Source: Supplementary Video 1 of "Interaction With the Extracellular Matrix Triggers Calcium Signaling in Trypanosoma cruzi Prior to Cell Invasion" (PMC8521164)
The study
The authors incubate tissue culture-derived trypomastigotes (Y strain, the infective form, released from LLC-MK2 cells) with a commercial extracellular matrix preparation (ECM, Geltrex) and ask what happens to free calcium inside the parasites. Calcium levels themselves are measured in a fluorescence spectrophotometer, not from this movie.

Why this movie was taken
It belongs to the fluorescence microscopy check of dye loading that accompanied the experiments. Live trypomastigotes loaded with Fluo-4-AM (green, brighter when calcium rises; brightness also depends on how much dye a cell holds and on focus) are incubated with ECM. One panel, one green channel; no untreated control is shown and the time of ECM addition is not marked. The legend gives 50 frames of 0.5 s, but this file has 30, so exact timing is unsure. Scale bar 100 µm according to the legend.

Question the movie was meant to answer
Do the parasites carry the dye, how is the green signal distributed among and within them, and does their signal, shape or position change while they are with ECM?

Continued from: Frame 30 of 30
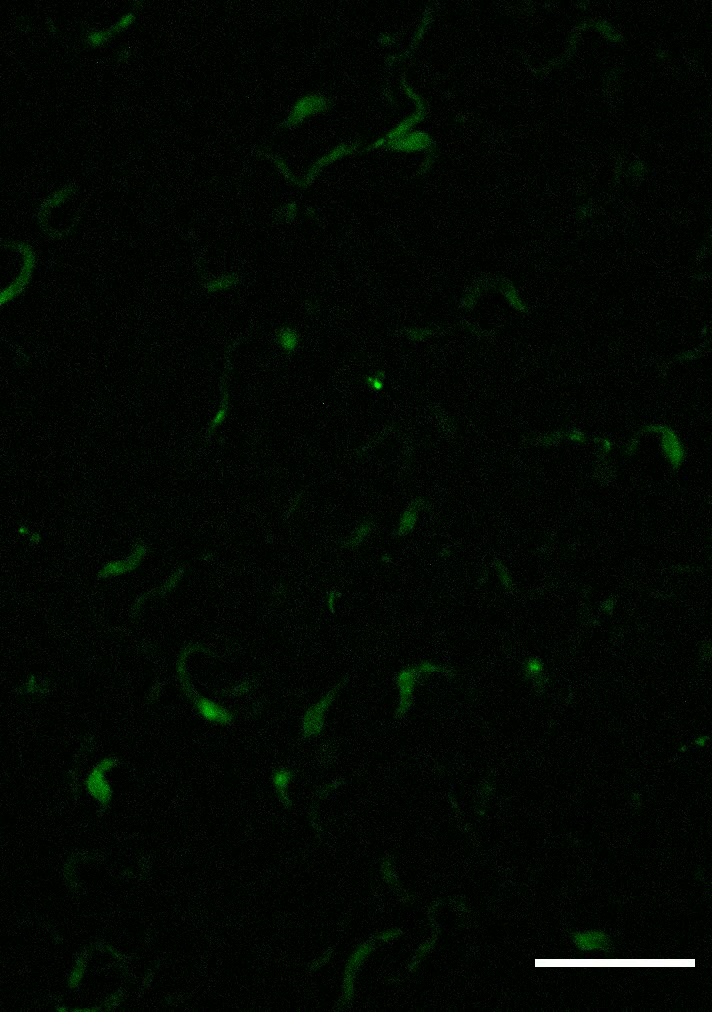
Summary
Trypomastigotes hold cleaved Fluo-4 in the cell body, and flagellar dynein bends that body because the flagellum is attached along it. If the legend's 0.5 s interval applies, the movie covers about 14.5 s. From frame 1, parasites carry very different amounts of signal. Some bend individually, mostly without travelling, so they are probably held by matrix or glass. The S-shaped cell unfolds by frame 7 (about 3 s), throws an arm sideways at frame 17 (8 s), is S-shaped again at frame 25 (12 s) and refolds by frame 30. A compact parasite beside it unfolds at frame 8 (3.5 s) and again at frame 18, spreads into a wave by frame 25 and is compact again at frame 30. The cell beside the upper tangle alternates between arch and club. Near the upper left edge, one parasite brightens about fivefold in place at frame 13 (6 s), holds to about frame 16 and then decays. Many neighbours barely move and lose roughly 20 to 50% of their signal by the end, probably through bleaching, perhaps with focal drift.

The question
The movie answers this partly. Many parasites clearly carry dye (frame 1), although unloaded cells would be invisible. Signal varies between cells and usually fills much of the body, with persistent brighter patches in the C-shaped and thin cells (frames 1 to 30). Shape changes clearly and reversibly in some cells (frames 7, 17, 25 and 30), with little net travel. Most brightness changes follow tilting or focus; the one strong exception is the upper left parasite, whose rise at frame 13 comes without a change of position or width. No shared Fluo-4 rise appears, although bleaching could mask a small one. Without an untreated control, a baseline or a marked ECM addition, the movie cannot show whether ECM changed calcium, movement or attachment.

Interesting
1. The upper left parasite's signal jumps within about one frame, holds for about 1.5 s, and loses half the gain in roughly 3 s, faster than still cells fade. A calcium transient in one cell fits, but its dimmer end gained more and a piece just below dimmed at the same time, so tilting into focus is possible; confidence is moderate. Co-load a calcium-insensitive dye for ratio imaging, record several focal planes, add a viability dye, and compare event rates with and without ECM or external calcium.

2. Some parasites return to earlier poses. The S-shaped cell looks alike in frames 1 and 30 and in frames 7 and 25, its lower neighbour regains its compact starting form, and the parasite above the U-shaped cell stands upright by frame 22 and lies down again by frame 28. This suggests tethering at one point with an active flagellum. I am fairly confident of the tethering, but not of ECM as its cause. Compare coated and uncoated glass, label the flagellum, and block laminin or fibronectin binding, both known for this parasite [PMC6380580].

3. The thin cell's bright patch drifts along its path from the first frames, reaching nearly a third of the visible cell length by frame 23, then returns most of the way by frame 30. The faint ends shift with it, so the whole cell probably slid back and forth; a moving calcium signal is less likely. Add a membrane marker, and label nucleus, mitochondrion and acidocalcisomes to see what the patch is.

